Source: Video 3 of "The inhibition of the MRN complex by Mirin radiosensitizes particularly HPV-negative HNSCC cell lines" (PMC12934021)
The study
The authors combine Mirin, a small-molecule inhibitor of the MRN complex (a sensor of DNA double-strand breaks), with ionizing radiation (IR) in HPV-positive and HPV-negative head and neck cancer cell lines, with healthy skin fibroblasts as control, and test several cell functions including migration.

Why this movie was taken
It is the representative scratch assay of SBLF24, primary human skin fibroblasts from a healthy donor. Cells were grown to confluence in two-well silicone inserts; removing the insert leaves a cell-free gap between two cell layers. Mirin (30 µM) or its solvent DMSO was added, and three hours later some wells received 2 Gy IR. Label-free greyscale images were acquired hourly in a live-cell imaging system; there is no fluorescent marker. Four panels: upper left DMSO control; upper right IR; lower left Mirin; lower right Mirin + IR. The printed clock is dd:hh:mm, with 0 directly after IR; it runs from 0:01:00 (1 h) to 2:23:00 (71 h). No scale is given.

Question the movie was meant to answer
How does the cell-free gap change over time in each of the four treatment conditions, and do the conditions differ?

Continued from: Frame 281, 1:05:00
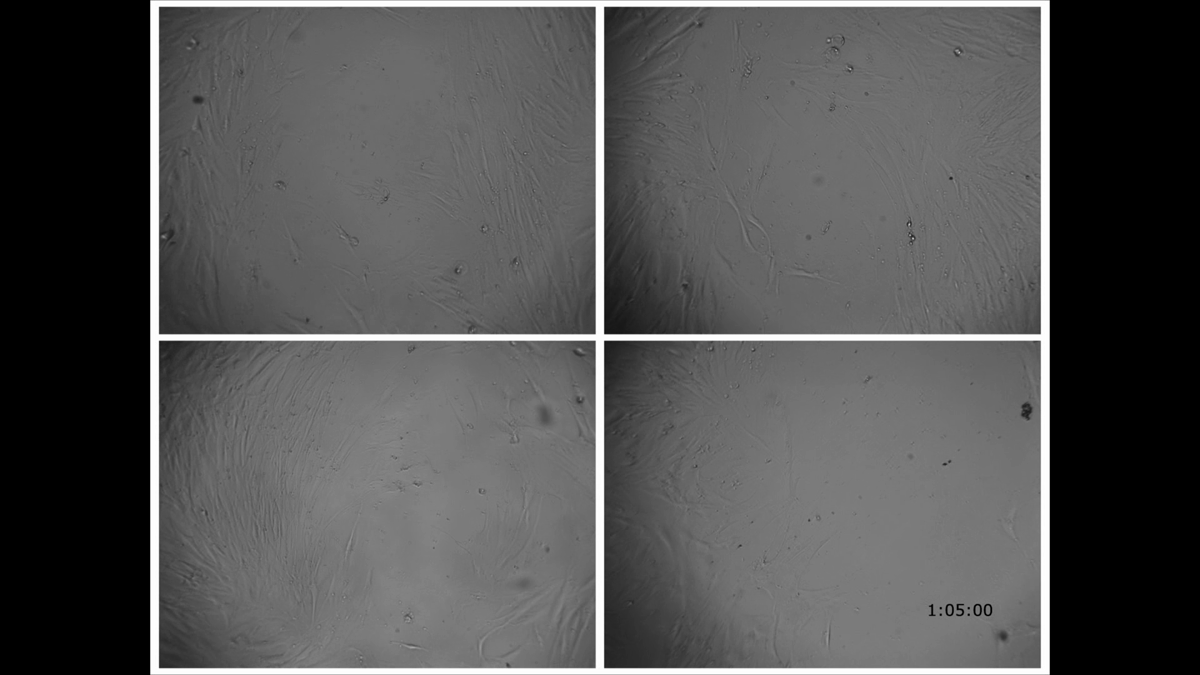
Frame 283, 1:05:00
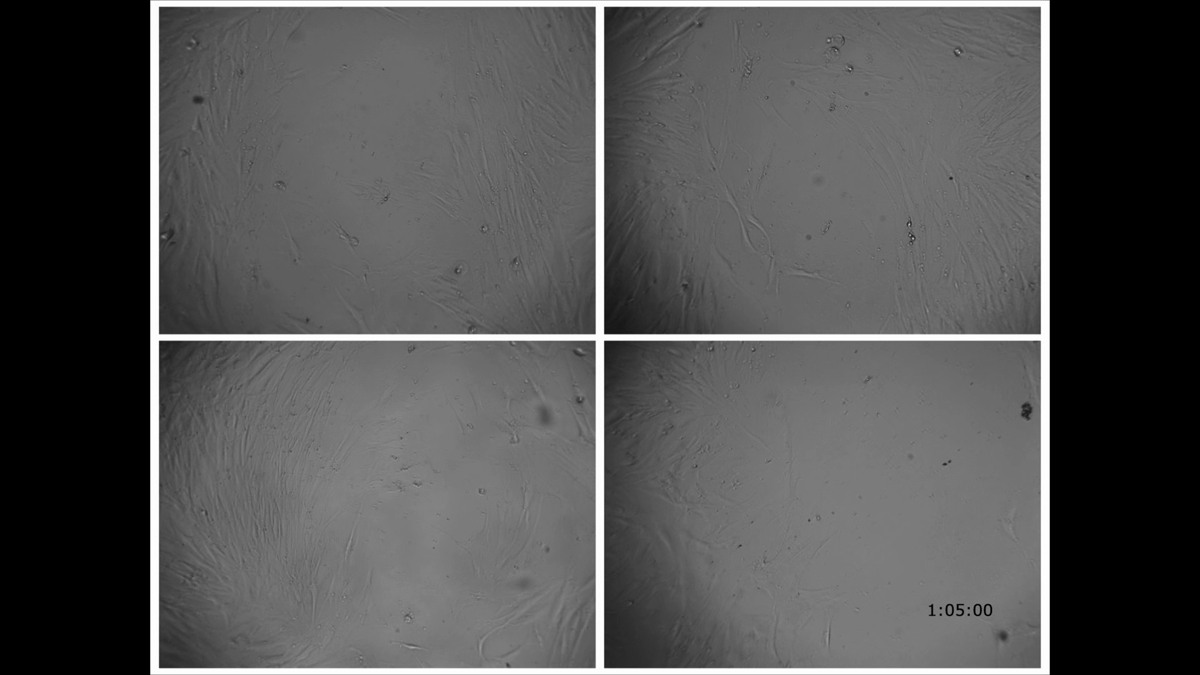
The fibroblasts have not moved. The clock still reads 29 h after irradiation, so this is the same time point held on screen, and the absence of change says nothing about stalling or about any treatment.

The held view does refine where the fronts lie. In Mirin, very flat, faint cells already occupy the upper mid-gap ahead of the dense layer, around a cluster of small bodies, so the gap there is less empty than it looks. In DMSO, broad, flat cells from the dense side reach mid-gap, and the fringed look of one comes partly from a refractile body that has drifted about this spot since about 10 h, probably debris riding on the cells. A nearby spindle with thin processes ends at a round body that has stayed with it for many hours. That body makes the cell look compact, so neither cell need be contracting or entering division.

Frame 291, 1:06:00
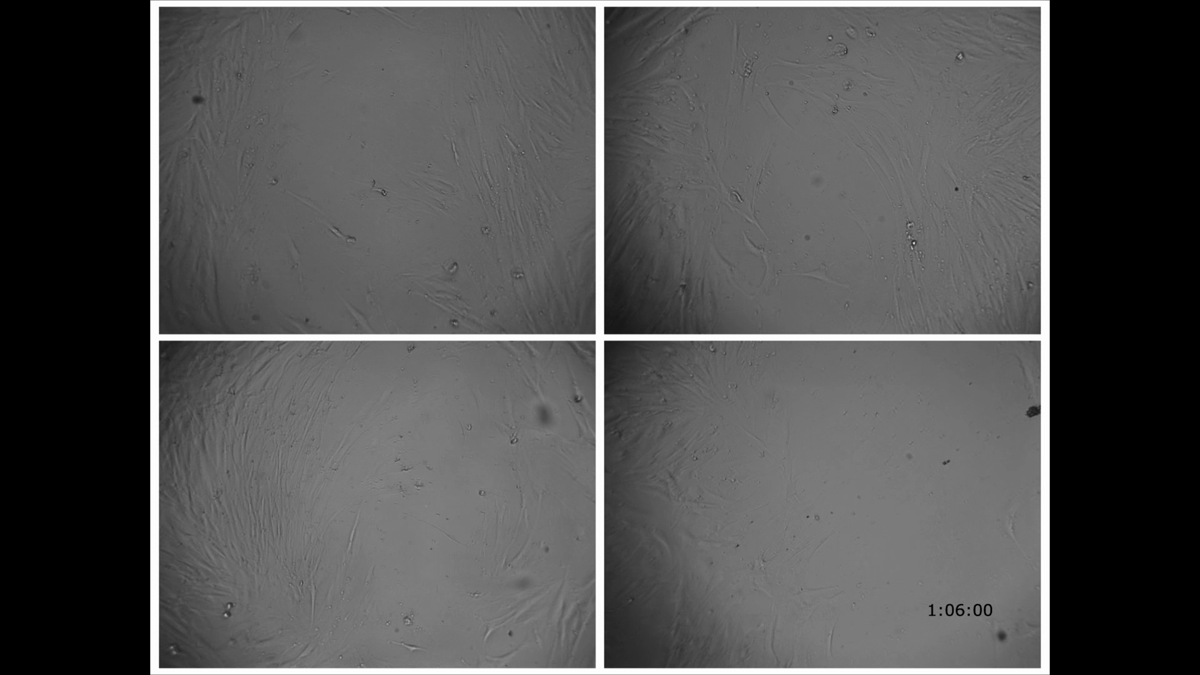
Individual fibroblasts change shape within an hour while the gaps barely narrow, so this interval shows adhesion turnover more than net advance. In DMSO, the flat mid-gap cells are still spread, with fine processes on both sides of the refractile body they carry. That body has taken on a forked outline, so its shape should not be read as a cell rounding up. The neighbouring spindle has lengthened, with a long, thin process reaching back toward the sparser margin and the round body still at its other end, which fits polarization rather than preparation for division.

In the IR well, the long wavy cells off the sparser margin have rearranged, so irradiated cells are still remodelling. A cluster of bright bodies at the dense margin persists, which makes dying cells or debris likelier than a brief mitosis.

A bright, figure-eight pair appears within Mirin's dense layer where a spread cell lay before, a good candidate for late division under MRN inhibition, though daughters cannot be traced in so dense a layer. Mirin + IR barely changes.

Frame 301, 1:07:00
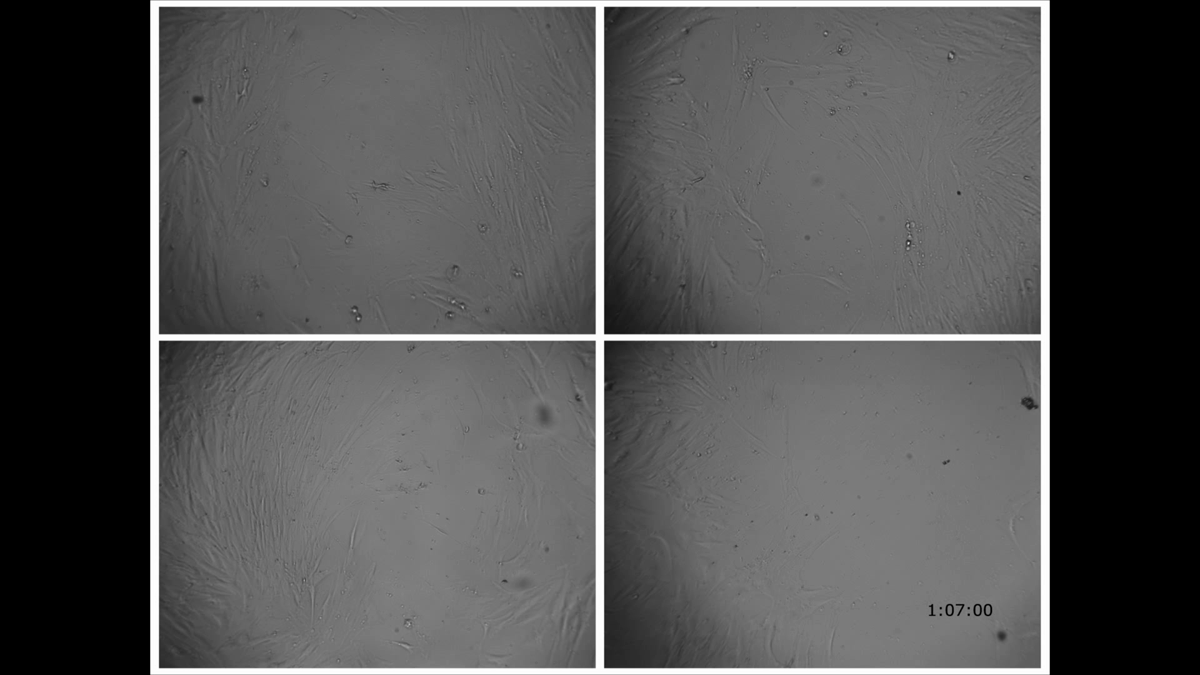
Control fibroblasts appear to be dividing while the gaps scarcely narrow. In DMSO, new bright pairs stand low in the gap and among cells near the dense margin, consistent with mitoses that would add migrating cells, although neither can yet be followed to daughters. The flat mid-gap cells stay spread, with fine processes around the refractile body, whose outline has changed again; the cells themselves show no clear contraction. The nearby spindle still carries its round body at one end, supporting cargo rather than a rounded cell.

Mirin's bright pair has vanished from the dense layer within an hour, as expected if two rounded daughters respread among their neighbours. The refractile body on its sparse side has been there since at least 27 h, so it is probably debris rather than another division.

In the IR well, the cells off the sparser margin continue to remodel, one of them curving into a long arc. The far-side Mirin + IR cell has become a thin crescent, without clear forward movement. One hour still cannot rank treatments.

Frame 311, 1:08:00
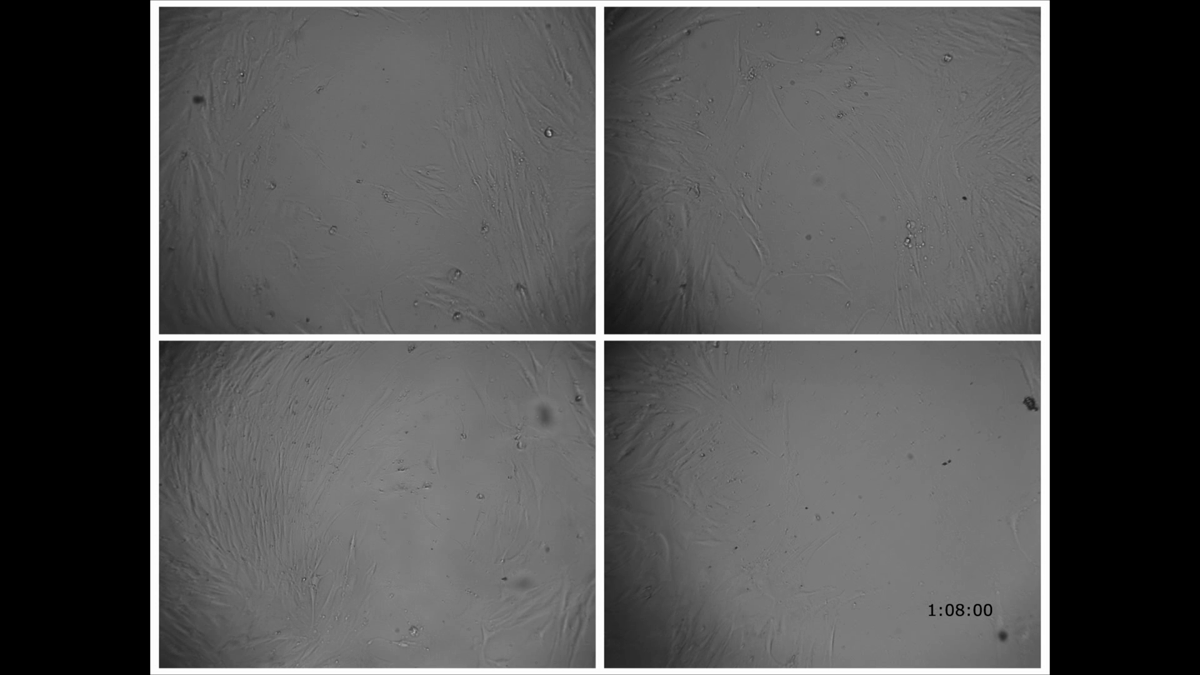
The control fibroblasts appear to be turning over rounded cells within an hour, consistent with continuing mitosis, while the gaps change little. In DMSO, the bright pair low in the gap is gone and the pair among the nearby cells has largely disappeared, probably by respreading as adhesions re-form, though the low pair could have detached. A new bright, round cell stands in the dense layer, a candidate mitosis. The mid-gap refractile body has curled up while the flat cells beside it remain, as expected of debris moved by the cells. Lower down, the round body has shifted toward the sparser margin with its flattened neighbour, supporting cargo carried by that cell.

In the IR well, the bright bodies at the dense margin are now surrounded by more small particles. This favours a dying, fragmenting cell over mitosis, but cannot be attributed to radiation. Nearby cells remain spread, and the long arc off the sparser margin persists in altered form. Mirin and Mirin + IR scarcely change.

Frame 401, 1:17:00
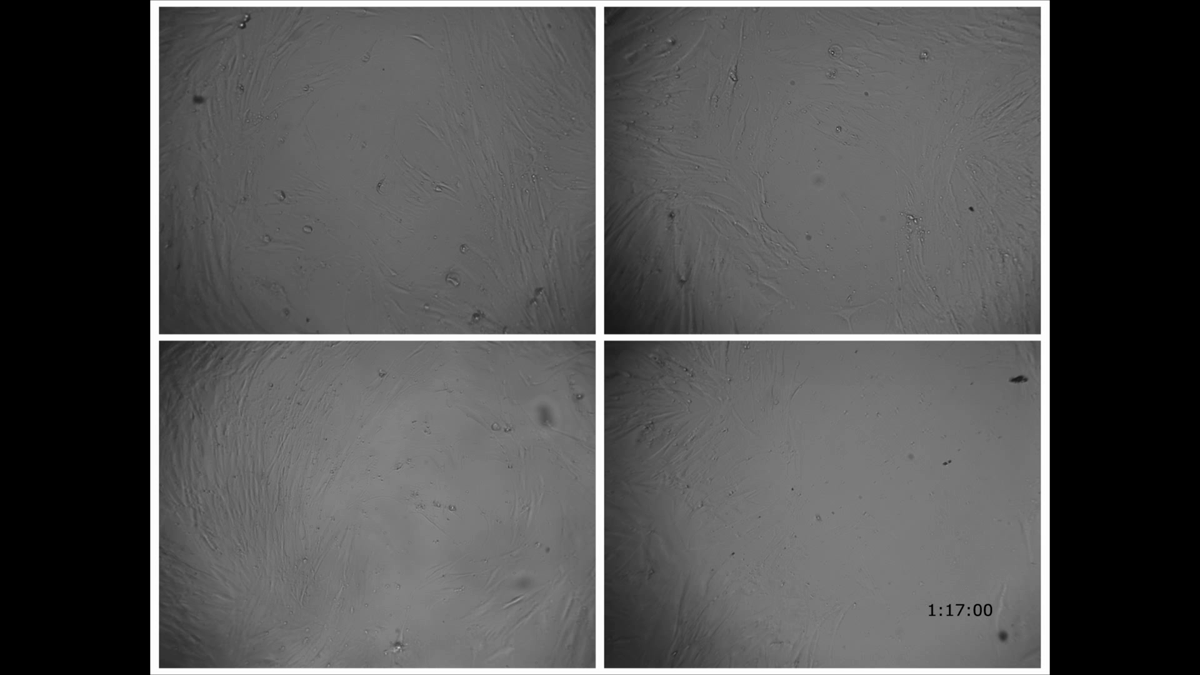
The fibroblasts are still filling the free space by crawling, and over these nine hours the irradiated and the Mirin layers both change visibly. In the IR well, long cells stream from the sparser margin's lower half toward mid-gap, many sharing one orientation. They probably align through contact guidance, as neighbours and deposited matrix steer their protrusions. In Mirin, slender cells from the dense layer curve over the top of the gap toward the sparse side, so it is being bridged there although the dense front lower down has hardly moved. In DMSO, spindles from the dense margin extend into the upper gap and others fill the bottom, but mid-gap stays sparse.

Candidate mitoses continue without irradiation: bright bodies appear for one hour at 38 h at the top of the Mirin gap and near DMSO's sparser margin, each beside a persistent refractile body that remains afterwards. Mirin alone therefore probably permits division. Neither irradiated well shows an equally clear event in these hours. In other human fibroblasts, 1.5 Gy cuts mitosis below a quarter of control by 24 h (PMC1440780), so this fits checkpoint arrest, but a single field is weak evidence.

The persistent bodies at IR's dense margin still favour a dead cell or debris. Mirin + IR changes least, though its uneven layout still prevents ranking.

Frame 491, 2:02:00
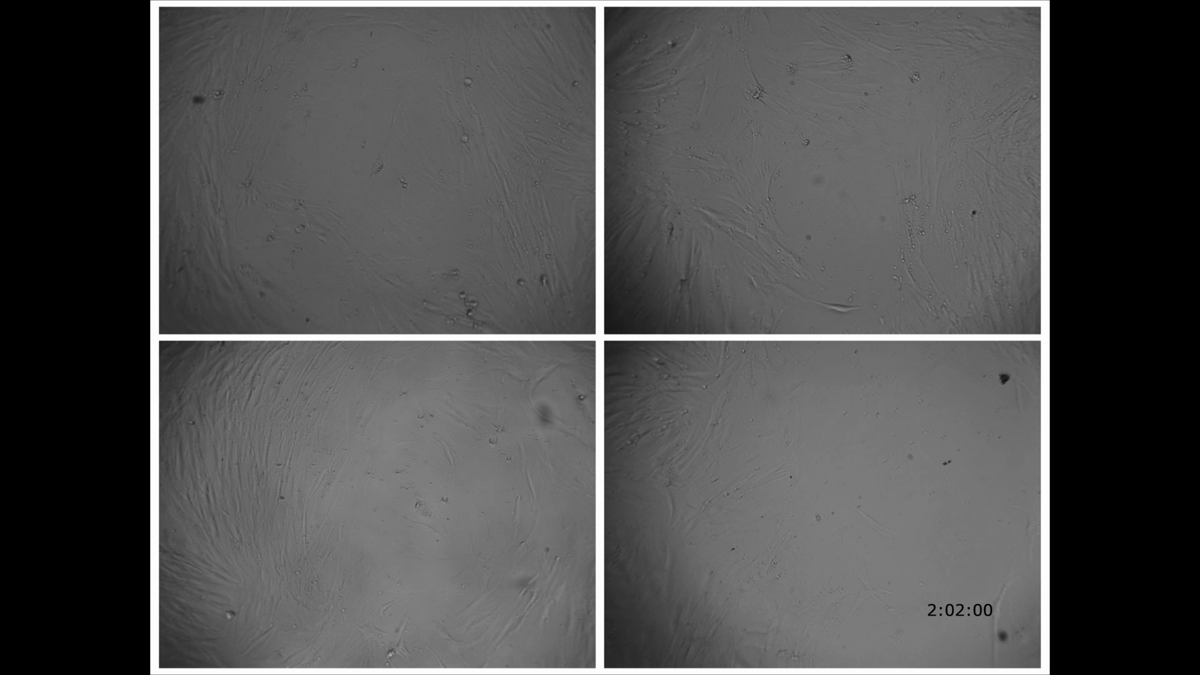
A fibroblast very probably divides inside the irradiated gap, while crawling continues in all four wells and every gap keeps an open area at 50 h. In the IR well, a flat spindle off the sparser margin rounds into a bright ball with a trailing retraction fibre at 43 h, and at 44 h two slender cells lie side by side there before spreading apart. At least some cells can therefore pass through mitosis almost two days after 2 Gy, as expected if their checkpoint has been satisfied. IR's aligned cells hold their lead, flat cells now nearly bridge the top, and a spread cell low in the gap has drawn into a taut spindle.

DMSO shows a bright pair in mid-gap at 45 h that is gone an hour later. In Mirin, a cell low on the sparse side contracts at 46 h, forms a bright doublet at 47 h and flattens at 48 h. Both fit division. Flat cells from DMSO's sparser margin form a loose diagonal stream across the lower gap, while along the dense margin they lie mostly parallel to the edge.

Mirin's arch over the top has broadened, with more flat cells beneath it. Mirin + IR sends slender cells forward on its own, modestly, and more cells show at its far side, still without a fair ranking.

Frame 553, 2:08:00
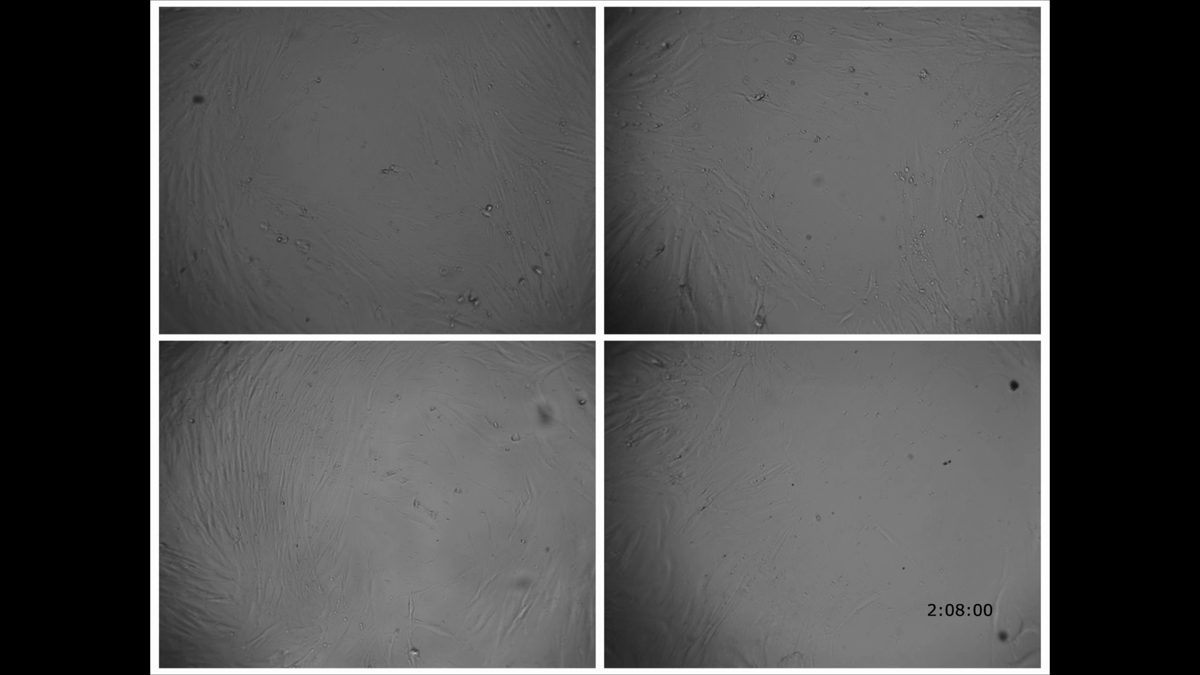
Division, not only tension release, now seems to reshape the irradiated gap. In the IR well, the taut spindle low in the gap becomes a bright, two-lobed body at 51 h, respreads at 52 h, and by 55 h two separate cells lie there, so it probably divided 51 h after 2 Gy. A neighbouring cell could instead have moved in between the hourly images. The stream from the sparser margin lengthens toward mid-gap.

In Mirin, a refractile, dumbbell-shaped pair low in the gap at 51 h stretches apart and flattens by 53 h, another candidate division, and a branched, flat cell now occupies the lower gap. Its dense layer edges inward and the top is covered by thin, aligned cells. A new bright pair at DMSO's dense margin also fits division.

At the base of IR's sparser margin, a refractile body comes into view from beyond the field at about 54 h and rises with the cells around it. It could be a dead cell or debris being carried, or a rounded cell; no daughters are visible. Mirin + IR fans out slightly, too little to rank, and all four gaps keep an open centre.

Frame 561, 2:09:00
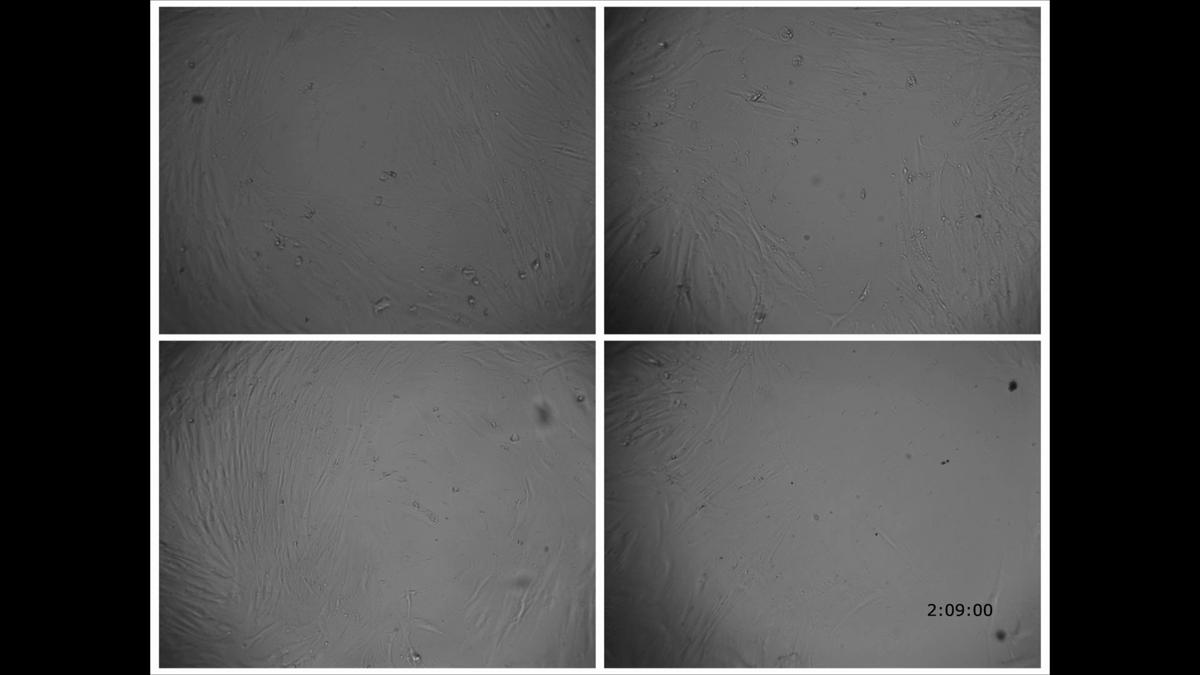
The fibroblasts again change shape within an hour while the gaps stay open, so this step shows adhesion and tension turning over more than net advance. In DMSO, the bright pair at the dense margin is gone an hour after I noted it. That brevity fits late mitosis followed by respreading, although detachment is possible and no daughters can be traced. A bright, angular cell now stands low in the same gap. Its corners suggest it is still anchored, so it could be contracting, entering division or respreading.

In the IR well, the two cells low in the gap, probably sisters, now differ: one has drawn into a compact, tapered body while the other stays flat and branched, with thin processes between them. Contractility therefore persists 57 h after 2 Gy. The refractile body at the sparser margin's base is still there after about three hours, longer than the one-hour rounding of the likely divisions in this well, which favours a carried dead cell or debris.

Mirin's branched cell and fronts essentially hold position, and Mirin + IR shows no convincing advance.

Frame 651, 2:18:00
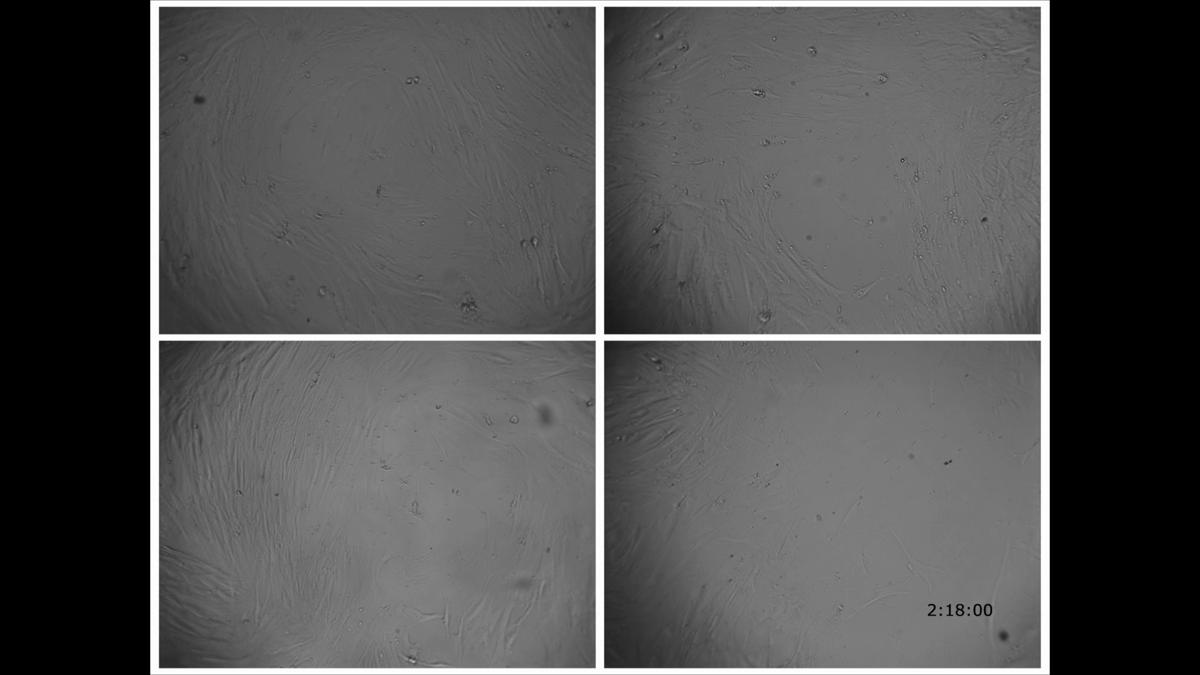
The fibroblasts are bridging their gaps as aligned streams rather than as single pioneers, though open pockets remain in all four wells. In DMSO, cells from the sparser margin curve across the lower gap toward the dense side, leaving the upper centre emptiest. In the IR well, cells span the top, and the cells low in the gap have respread with long processes that appear to meet the incoming stream. Crawling and contact guidance therefore persist 66 h after 2 Gy.

In Mirin, a bright pair replaces the branched cell's body at 58 h; an hour later a flat cell and a smaller curved one lie there, a strong candidate for mitosis. The dense front edges inward. DMSO's angular cell vanished within an hour, probably respreading, and a new pair stands on its dense margin. At the base of IR's sparser margin, a cell thickens at 60 h, is round at 61 h and slender again at 62 h, another possible division. The refractile body just below it has lasted 12 h and so behaves differently, as debris or a dead cell would.

In Mirin + IR, slender, curved cells stand out farther into the gap, one nearly meeting a far-side cell, and several cells now occupy the far upper edge. Migration continues from both sides there, but the layout still prevents ranking.

